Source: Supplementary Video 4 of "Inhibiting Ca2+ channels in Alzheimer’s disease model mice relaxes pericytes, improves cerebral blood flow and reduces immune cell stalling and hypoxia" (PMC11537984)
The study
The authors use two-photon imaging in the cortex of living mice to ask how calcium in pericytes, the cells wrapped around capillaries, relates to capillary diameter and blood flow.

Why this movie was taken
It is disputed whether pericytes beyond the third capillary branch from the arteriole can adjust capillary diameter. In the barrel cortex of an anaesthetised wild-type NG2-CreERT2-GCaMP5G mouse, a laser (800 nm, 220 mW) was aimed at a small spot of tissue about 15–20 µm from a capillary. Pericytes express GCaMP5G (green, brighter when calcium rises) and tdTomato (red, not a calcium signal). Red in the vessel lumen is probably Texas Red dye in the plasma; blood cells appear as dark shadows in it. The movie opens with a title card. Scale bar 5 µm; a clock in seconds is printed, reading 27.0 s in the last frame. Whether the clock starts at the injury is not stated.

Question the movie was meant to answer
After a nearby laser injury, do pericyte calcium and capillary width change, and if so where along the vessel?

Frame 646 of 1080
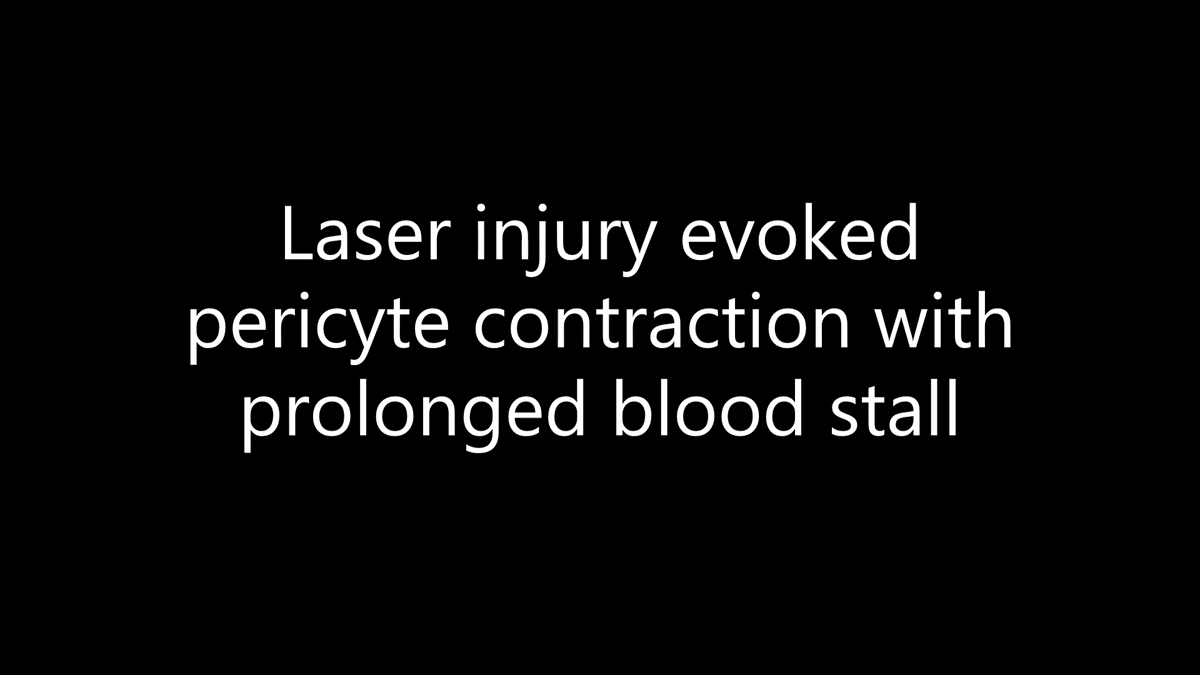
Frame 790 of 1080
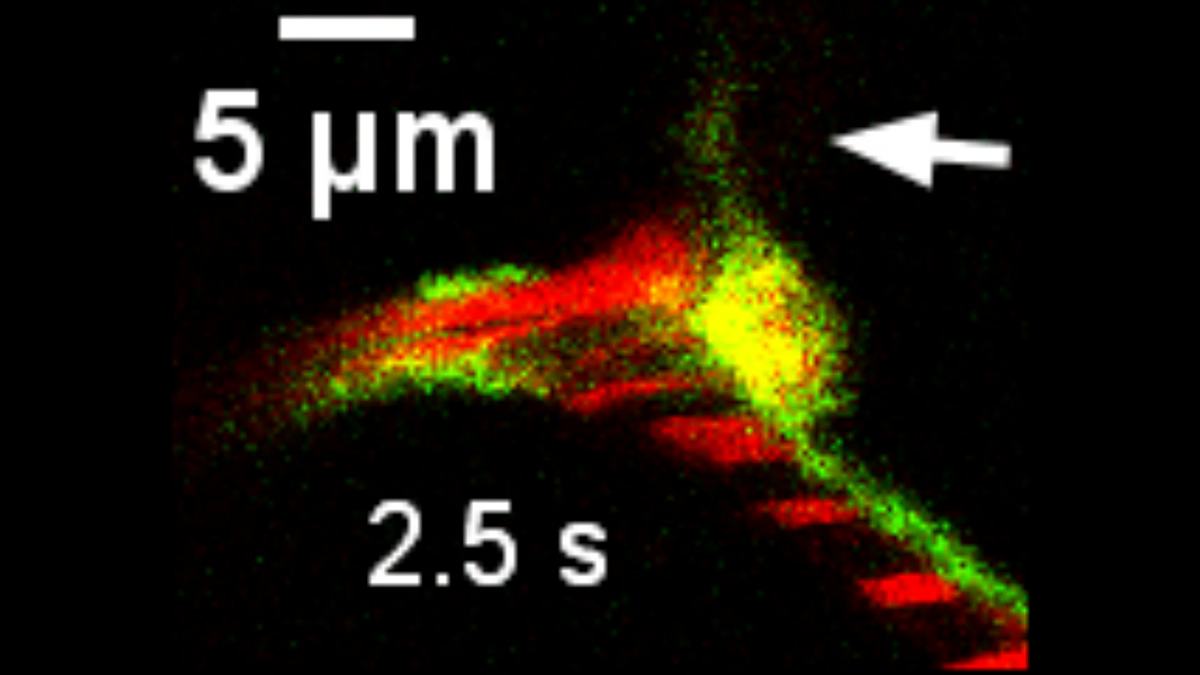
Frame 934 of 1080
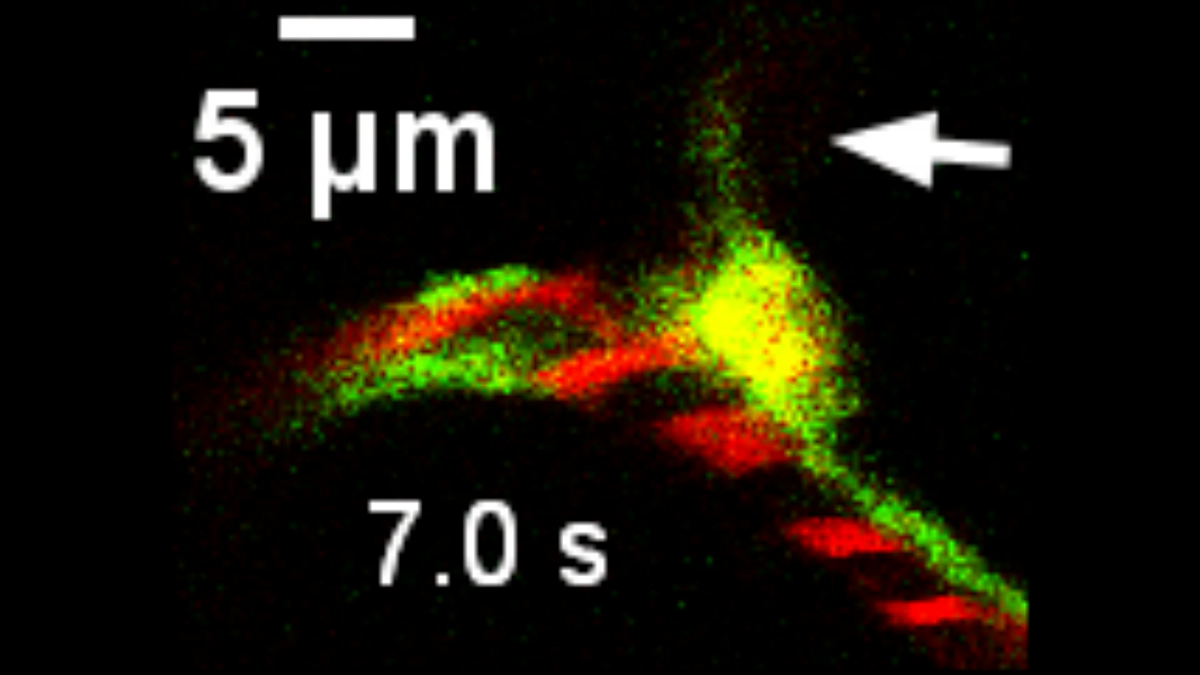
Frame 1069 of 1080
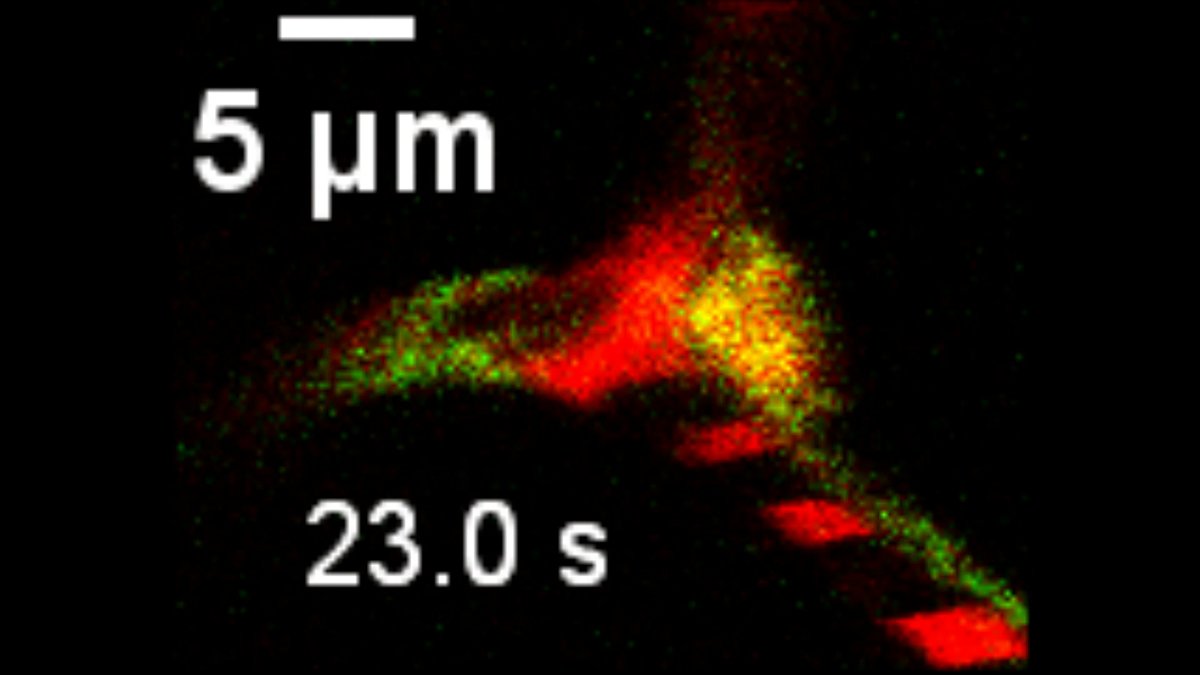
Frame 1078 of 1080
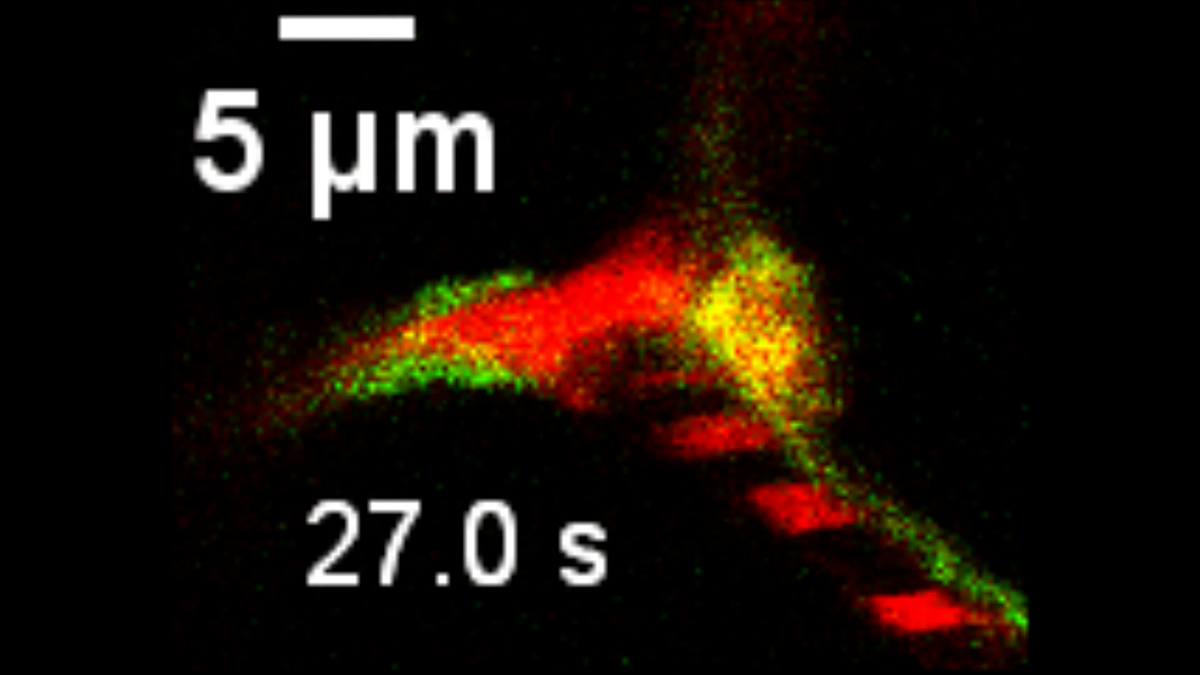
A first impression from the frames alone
The soma-bearing wall moves inward and stays there, while the opposite wall keeps its place. Seen: between -28.5/-12.5 s and 1.5 s the soma, including its outer edge, shifts toward the lumen by roughly 1-2 µm against the scale bar (estimated by eye). The inner curve of the junction hardly moves. The shift is still present at 27.0 s, although GCaMP5G has fallen. Brightening alone would swell the soma outline outward, not pull its outer edge inward. The first recording hints at the same thing: the top of the soma sinks slightly while the far wall stays put. The notes give widths but not which wall moved. Inference: a pericyte anchored to its tube could drag its own side inward. Swelling or a pressure wave from a lesion on the soma side would push the same wall, and the lesion position is not shown. Because the shift outlasts the calcium, it could be slow relaxation or lasting tissue displacement. This is a mechanical fingerprint that could separate the two explanations.

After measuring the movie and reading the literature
Pericyte body moves inward after nearby laser injury
In two of three recordings the body of a capillary-wrapping cell moved 0.5 to 1.5 micrometres toward its vessel after a nearby laser injury and stayed there, but in the third it was the opposite side that moved, so this looks like uneven narrowing and not a rule about which wall moves.

What could not be tested comes first. The lesion site is not shown, each recording is one optical plane, and contraction was not blocked here. The cause of the movement is therefore inferred.

What is seen: after injury the pericyte body moved toward its vessel in 2 of 3 recordings. In the third recording it moved about 1.3-1.5 µm, and in the first 0.5-1.0 µm, in both the calcium channel and the red channel, which carries no calcium signal. In the third this is not stage drift: a process about 11 µm away moved only 0.15 µm along the main axis. The shift lasted to the end of the recordings.

Recording 2 goes against the rule. There the process-bearing loop opposite the soma stepped about 0.8 µm toward it at injury, while the soma's sideways position did not change. In Extended Data Fig. 4b, by eye, the eighth-order soma also does not obviously move although its vessel narrows.

The reader's second half, that the opposite wall keeps its place, holds only locally. In recording 3 the left leg's lower process moved inward 0.8-1.1 µm and the junction curve also closed in. Farther along the lower leg both walls shifted the same way. In recording 1 the wall beneath the soma moved slightly with it.

Opposing structures did approach each other somewhere in 3 of 3 recordings. That favours narrowing by contraction over a push from one side alone, but the bodily shift of the lower leg, the unexplained lengthwise shift of a process in recording 1 and the possible large-vessel shift in recording 2 leave room for a pushing or tilting contribution. The one control vessel, lasered but not responding with calcium, widened briefly and showed no inward soma shift; its lesion site is unknown too.

Persistence is not a new clue. The source plots steady constriction while calcium decays (Fig. 3e), and in recording 3 calcium was still above baseline at the end.

The source reports constriction at somata by a single width; I found no text saying that the soma or one wall moved. Of the papers opened in passages, none described soma displacement. What remains new is small: a soma displacement in 2 of 3 recordings, within a known contraction. It does not separate pull from push. That would need lesions on each side of the soma, z-stacks and a contraction blocker.

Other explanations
1) Lesion swelling or pressure wave. For: immediate, lasting; bodily shift of the far lower leg; recording 2's far side and possibly its large vessel shift together; Extended Data Fig. 4b third-order panel, by eye, has a bright post-injury spot on the soma side and the vessel seems shifted as a whole. Against: convergence in 3 of 3. Sole cause about 12%; contributor about 40%.
2) Focus change or tilt: single plane, cannot be excluded; against it, soma matches stay at r 0.94-0.99 in recordings 1 and 3. About 12%.
3) Rigid drift: excluded as main cause in recording 3 and disfavoured in recording 1 (left process dy 0); real before injury in recording 2.
4) Brightness artefact: not for the main shift, which is also in red with no calcium signal; probably part of the extra inward edge creep (edge-green correlation 0.86). Under 5%.
5) Passive narrowing after flow loss: possible in recordings 2 and 3; less so in recording 1, where blood-cell shadows keep changing. Under 10%.

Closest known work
PMC11537984 (source, passages opened) is nearest: same recordings, constriction at somata and its persistence. Left as new: only that the soma body itself is displaced, 2 of 3 recordings, and that narrowing is uneven between walls.
PMC9057602 (passages opened): ET-1 and ischaemia constrict most at somata; diameters only.
PMC7201096 (passages opened): channelrhodopsin contracts pericytes in vivo; did not measure directly under the soma.
PMC10953087 (passages opened): review and model, constriction greatest at the soma, diameter only.
PMC8851476 (passages opened): retinal constriction and blood-cell stall at pericytes.
PMC13345136 (passages opened, a check, preprint): pericyte projections constrict individual branches at a branch point.
I saw no soma displacement in the passages read; they were not read in full.

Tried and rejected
Rigid shift for recording 3 (rejected). My earlier wording that the matched soma position is flat: corrected, since red shows a further 0.2-0.3 µm in recordings 1 and 3. My earlier view that recording 2 was undecidable: the time-binned run shows a step at injury in the loop and not in the soma's x, a counter-example. Lesion search in green at high gain: no usable spot in any recording; small specks left of recording 2 too weak to assign. Upper-leg walls of recording 3: unmeasurable while dark. Joint matching of both left strands failed, r 0.42-0.49. Control (8.3 px/µm): the 2nd-order capillary widened from about 97 to 120 px and returned by 20-25 s; the green at its far end moved (+0.71,+0.48), the SMC (-0.95,-0.71), debris 0; it shows that lasering alone need not move walls inward, but its lesion site is also unknown.

